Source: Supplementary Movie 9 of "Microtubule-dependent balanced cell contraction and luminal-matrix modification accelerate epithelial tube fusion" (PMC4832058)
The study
The authors film living Drosophila embryos in which branches of the tracheal system migrate and join. Specialised tip cells, called fusion cells, lead the branches and meet partner cells. The authors study the cytoskeleton, cell adhesion and secretion in these cells.

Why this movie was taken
It is part of the description of microtubule organisation in a migrating dorsal branch, with no perturbation. The tracheal driver btl-Gal4 expresses EB1-GFP (green), which labels growing microtubule plus ends, and mRFP-CAAX (red), which labels the cell membrane, including thin protrusions (filopodia). Yellow or orange is overlap of the two. It is a single merged panel; the dorsal branch is directed toward 2 o'clock (upper right). The frame counter and clock are printed at the top: 104 frames, about 3 s apart, for about 5 min. Scale bar 10 µm. The caption does not say which tip cell is in view; the text discusses fusion cells.

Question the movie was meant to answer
Where are growing microtubule plus ends found, and how do they move, relative to the cell membrane and its protrusions?

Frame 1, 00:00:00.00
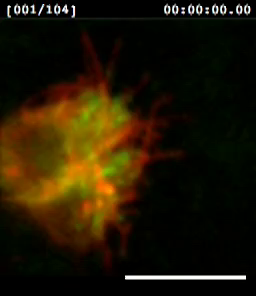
Two adjoining cells at the tip of a dorsal tracheal branch are probing the tissue ahead with filopodia; the stalk behind them is outside the view. In work on this system, Branchless/FGF gives a pair of tip cells their motility; one becomes the fusion cell and the other the terminal cell, and later FGF attracts terminal cells but repels fusion cells (PMC5117212). The fusion cell extends filopodia to meet its partner from the other side of the embryo and join the two tubes. Microtubules could supply tracks for delivering membrane and adhesion proteins to that front. EB1 binds the freshly polymerised cap of a growing microtubule and leaves as the lattice ages, so each EB1-GFP streak marks an end that is probably growing now; stable or shrinking microtubules stay unseen. The movie asks whether these ends stop in the cell body or enter filopodia.

The tip is already polarised. Filopodia about 3–5 µm long fan out from its leading side, while a rounded, dimmer area behind is probably a nucleus. Short EB1 streaks crowd the cytoplasm between that area and the front, whereas most filopodia carry membrane marker with little EB1. Bright internal mRFP-CAAX spots are probably endosomes or Golgi. Membrane folds suggest more than one cell, perhaps the fusion and terminal cell, but which is which is unclear, and one frame cannot give growth direction.

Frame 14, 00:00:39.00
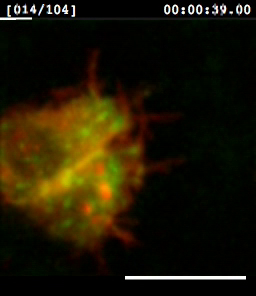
Growing microtubule ends do not all stop in the cell body: a few reach the leading rim and enter protrusions. During the first 15 s, an EB1 signal passes from the base to the tip of one thin leading filopodium at roughly 0.1 µm/s, a plausible rate for plus-end growth. The filopodium shortens from its tip at the same time, so the end and the tip meet at about 12–15 s. EB1 fades there by 21 s, and the filopodium keeps shrinking, from about 4 µm at the start to a stub by 27 s. Arrival of a growing end therefore did not stop retraction, which actin disassembly or retrograde flow probably drives. By 27 s another streak occupies a neighbouring protrusion, where a fainter spot now sits near its far end. Most filopodia still show only membrane marker.

Within the cytoplasm, EB1 streaks are replaced between samplings, as expected if plus ends grow briefly and then pause or shrink, though I cannot follow most individually. The longest filopodium shortens by about 1–1.5 µm while the cell body barely advances, so this is probing rather than net migration. A clearer membrane seam separates two EB1-rich regions, strengthening the case for two adjoining cells.

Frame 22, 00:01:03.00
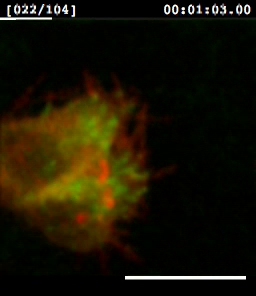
In the lower of the two adjoining cells, growing microtubule ends now seem to advance together toward the leading membrane. A compact EB1 cluster sits just ahead of the bright internal membrane compartments until about 54 s. By 60 s it is replaced by separate streaks splayed outward to the rim, and these are still there at 63 s. If they are the same ends, they covered about 1–1.5 µm in 6 s, or 0.2 µm/s, plausible for plus-end growth, though new ends could contribute. This fan supports an outward-facing array that could direct vesicle delivery to the front, but no cargo is seen travelling along it.

The filopodia ahead remain almost free of EB1. The long upper one shortens by nearly 2 µm, and a thin new one is visible on the rear flank, with an EB1 streak at the cell margin nearby. The internal compartments elongate and line up behind the fan, perhaps remodelled by microtubule motors. The seam blurs, probably from focus drift rather than junction loss.

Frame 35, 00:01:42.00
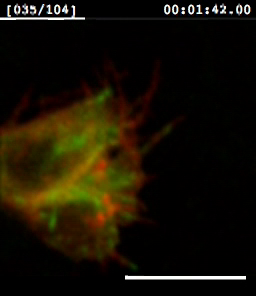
Growing microtubule plus ends now enter one leading filopodium more than once. At 75 s an EB1 streak sits near the base of a short protrusion and travels outward as the protrusion lengthens, nearing its tip by 90 s. A second streak, further back at 96 s, is about 1 µm farther out at 102 s. Both move at roughly 0.15 µm/s, consistent with plus-end growth. The filopodium, now about 4.5 µm long, persists, unlike the earlier one that vanished after entry. Microtubules might stabilise it or carry cargo to it, but another filopodium nearby lengthens by over 1 µm without visible EB1, so extension does not seem to require a growing end; actin probably drives it.

EB1 also appears at the tip of a filopodium on the lower cell by 102 s. Another streak lies beside that cell's probable nucleus, pointing across the branch, so not every end grows forward. The seam sharpens again between two nucleus-like areas, supporting two intact cells and a focus change earlier.

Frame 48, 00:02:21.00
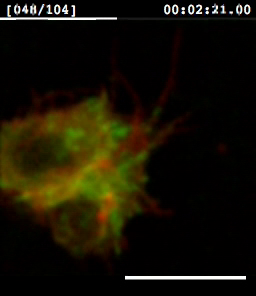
A growing microtubule plus end now runs nearly the full length of a filopodium. The EB1 streak tracked earlier moves about 2 µm farther out, reaching the tip region by 120 s at roughly 0.13 µm/s, and stays there until 126 s. It is no longer distinct by 129 s, as expected if growth stalls at the tip and EB1 dissociates, though loss of focus is possible. The protrusion persists and looks forked, and a further streak moves about 1.5 µm along it from its base between 120 and 132 s, so entry is repeated.

Entry also spreads to the lower cell's forward protrusion, where EB1 lies along the shaft at 111–114 s and farther out by 126 s. Entry and extension do not go together in every filopodium. The lower cell's rear protrusion, which had EB1 at its tip, retracts by over 1 µm to a stub, while the long upper filopodium extends by over 2 µm, mostly before 129 s, with no clear EB1 along its shaft; a spot sits at its base only by 138–141 s. Actin polymerisation probably drives that extension.

In the lower cell, EB1 streaks again splay toward the leading rim, so the outward-facing array is being renewed. The leading front itself hardly advances.

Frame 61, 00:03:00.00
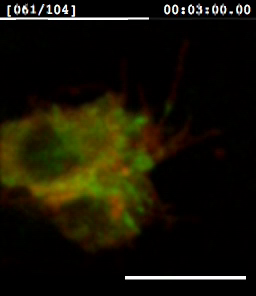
Growing plus ends now clearly enter the long upper filopodium. An EB1 streak on its lower shaft at 162 s moves about 0.75 µm outward by 168 s, and a second follows from the base, reaching a similar position by 180 s, both at roughly 0.1 µm/s. Neither is seen beyond about the lower third, and the tip retracts by nearly 1 µm, mostly in the last 6–12 s. So microtubule entry does not prevent shortening. The forked protrusion instead reaches about 2 µm farther out, with EB1 seen only intermittently in one fork.

The leading rim, the internal compartments and both nuclei shift forward together by about 0.5–1 µm. A membrane-marked spot ahead of them stays in place, which argues against drift of the whole field, but the spot is unidentified, so slow migration is only one reading. In the lower cell, long, curved EB1 signals skirt these compartments between 153 and 174 s. At 2–3 µm, they probably represent several ends growing along bundled microtubules. A rounded EB1 patch at the rim by 180 s may be clustered ends, but growth direction there is unresolved.

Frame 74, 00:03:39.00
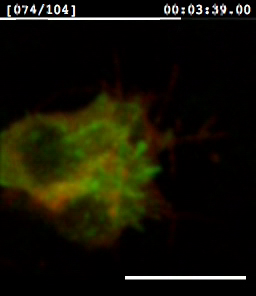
Growing microtubule ends keep reaching the leading filopodia, but this does not keep them extended. The rounded EB1 patch at the rim at 180 s resolves into a streak that moves into the base of the forked protrusion by 189–192 s, about 1.5 µm at 0.1–0.15 µm/s, so it was probably a group of ends growing forward together. In the long upper filopodium, the streak seen at 180 s moves about 0.7 µm outward by 186 s and is then lost. That filopodium shortens by about 2 µm over the interval, steadily rather than in a collapse, as expected if actin disassembly or retrograde flow drives retraction. EB1 also appears well out along the lower cell's protrusion at 189–192 s, only briefly.

Other filopodia grow with little or no EB1. The forked protrusion lengthens by about 1 µm and gains a fine side branch, with EB1 mainly near its base. From the bend of the lower cell's protrusion, a thin filopodium points toward the flank and lengthens by about 1 µm after 207 s without visible EB1.

New streaks splay outward near the junction; between 213 and 219 s, one probably advances about 1 µm and ends in a small bulge of the margin. This could be a nascent protrusion, though whether microtubules help push it out is unresolved.

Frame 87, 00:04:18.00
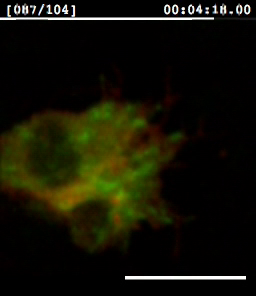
Growing microtubule ends now fill the base of the forked protrusion as its outer arms withdraw by about 2 µm. From 231 s on, EB1 streaks keep appearing in this widening base and shift outward only slowly, so they are probably successive ends rather than one. Microtubules may be consolidating the base while actin disassembly shortens the arms, though arms leaving focus could look similar.

Entry also spreads to other protrusions. On the upper flank, EB1 leaves the margin at 249 s, enters a thin filopodium and nears its tip by 258 s, at 0.1–0.2 µm/s, while the neighbouring filopodium shortens by over 1 µm. The lower cell's forward protrusion receives streaks repeatedly, reaching its outer end at 237 s and again near 250 s. The thin filopodium branching from that protrusion toward the flank lengthens by another 1 µm or so by 249 s without visible EB1, so extension again does not need a growing end inside.

The margin bulge seen at 219 s flattens by 231 s. EB1 returns to that stretch of rim at 240–243 s, and a thin filopodium starts to grow from about the same place at 252–258 s. The nuclei, rim and membrane-marked spot ahead all shift forward by roughly 0.5–1 µm, so part of this movement may be drift.

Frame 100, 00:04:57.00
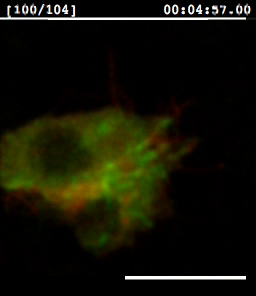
Growing microtubule ends line up toward the leading protrusions while filopodia lengthen and shorten with no fixed relation to EB1. A compact EB1 cluster beside the cell junction brightens at 264–273 s and stays bright at 291–297 s, when near-parallel streaks ahead of it aim at the leading protrusions. It may be a persistent growth site or crossing bundles. One streak advances about 1.5 µm into a protrusion base in 6 s if it is the same end (0.25 µm/s, faster than most here). Beside the upper cell's nucleus, a 2–3 µm EB1 signal probably marks several ends on a bundle, a possible route forward for cargo.

On the upper flank, the filopodium that EB1 entered keeps the signal at its tip until 267 s and a second streak reaches its base at 267–270 s; it then lengthens further, by nearly 2 µm over the interval, after that EB1 has faded. A straight, thin filopodium also grows about 2–3 µm from the leading rim by 288 s with no clear EB1 in its shaft, reaching the membrane-marked spot ahead, which now lies at its end. The long upper filopodium shortens into a fork, and the lower cell's protrusion withdraws despite repeated entry. Actin turnover probably sets these lengths, although focus shifts may contribute.

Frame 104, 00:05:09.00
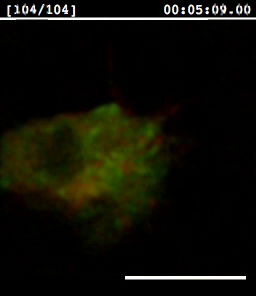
Growing microtubule ends keep reaching several parts of the cell margin, not just the front. Near-parallel EB1 streaks still point into the leading protrusion bases until 306 s, and EB1 extends into the base of the straight, thin leading filopodium at 300–303 s. In the upper cell, a streak beside the nucleus at 300 s appears to move toward the flank, nearing the membrane by 306 s at roughly 0.1 µm/s. In the lower cell, EB1 near the nucleus probably shifts about 2 µm rearward to the opposite margin between 297 and 306 s, if it is the same end. The array is therefore biased forward but not exclusively so.

The EB1 cluster beside the junction is still present at 306 s, somewhat weaker, alongside the forward streaks, so it may be a lasting growth or nucleation site. The filopodia hardly change through 306 s. At 309 s both markers dim by about 30% together across cells and protrusions, more likely a focus or acquisition change than microtubule loss or filopodial collapse.

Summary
Two adjoining cells at the branch tip, perhaps the fusion and terminal cell, keep renewing a forward-biased microtubule array while probing with filopodia. From 0 s, EB1 streaks crowd the cytoplasm between the upper cell's nucleus and the front. In the lower cell they splay to the leading rim by 60–63 s, and such fans recur. Growing ends enter individual filopodia at 0–15 s, 75–132 s, 162–189 s and 249–270 s, and near-parallel streaks point into protrusion bases at 291–306 s. EB1 entry has no fixed relation to filopodial length: some filopodia retract with EB1 inside (0–27 s, 180–189 s), some lengthen with it (75–90 s) or after it (249–297 s), and others lengthen without it (207–249 s, 252–288 s). Actin turnover probably sets their length. The array could carry membrane and adhesion proteins forward, but no such transport was seen. The nuclei and leading margin shift forward together by only 1–2 µm, which may be migration or drift. Contact with a partner cell is not seen, and the fusion cell cannot be identified. Both markers dim by about 20% between 60 and 66 s and again at 309 s, and the membrane marker fades by about a third in between while EB1 holds, so some late filopodial loss may be fading or defocus.

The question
Growing plus ends lie mainly in the cytoplasm ahead of and around the nuclei, reach the leading membrane, and repeatedly enter a minority of filopodia. The movie answers the location clearly and the movement partly. The fan at 63 s shows ends at the rim; the streak at the base of the long upper filopodium at 180 s shows entry. Outward travel at about 0.1–0.17 µm/s is best supported at 0–15 s, 75–120 s, 162–186 s and 249–258 s. Three ends apparently reached a filopodium's tip region (by 15, 120 and 258–264 s); others were lost partway. Some ends probably grow toward the flank or rear (300–306 s). Sampling, crowding and focus prevent reliable tracking of most ends in the cell body.

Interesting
First, EB1 stays concentrated beside the cell junction from about 246 to 306 s, brightest at 264–273 and 291 s. This could be a non-centrosomal nucleation or anchoring site, or simply crossing bundles. Confidence is low to moderate. Imaging γ-tubulin or Patronin with EB1, and tracking regrowth after local depolymerisation, would test it.

Second, a filopodium can retract while a growing end reaches its tip (0–27 s), while two others extend without visible EB1 (207–249 s and 252–288 s). Yet one lengthened by about 3 µm with EB1 inside (69–102 s). Entry may therefore serve delivery or signalling more than length control. Confidence is moderate, because few filopodia were followed. Imaging EB1 with an actin marker across many filopodia, then severing microtubules acutely, would test this.

Third, bright membrane-marked compartments sit just behind the lower cell's EB1 fan at 63 s and remain near the front at 180 s. Microtubule motors might hold a secretory or recycling store there. Confidence is low. Rab11 and Golgi markers would identify the compartments; blocking dynein or kinesin would test their positioning.

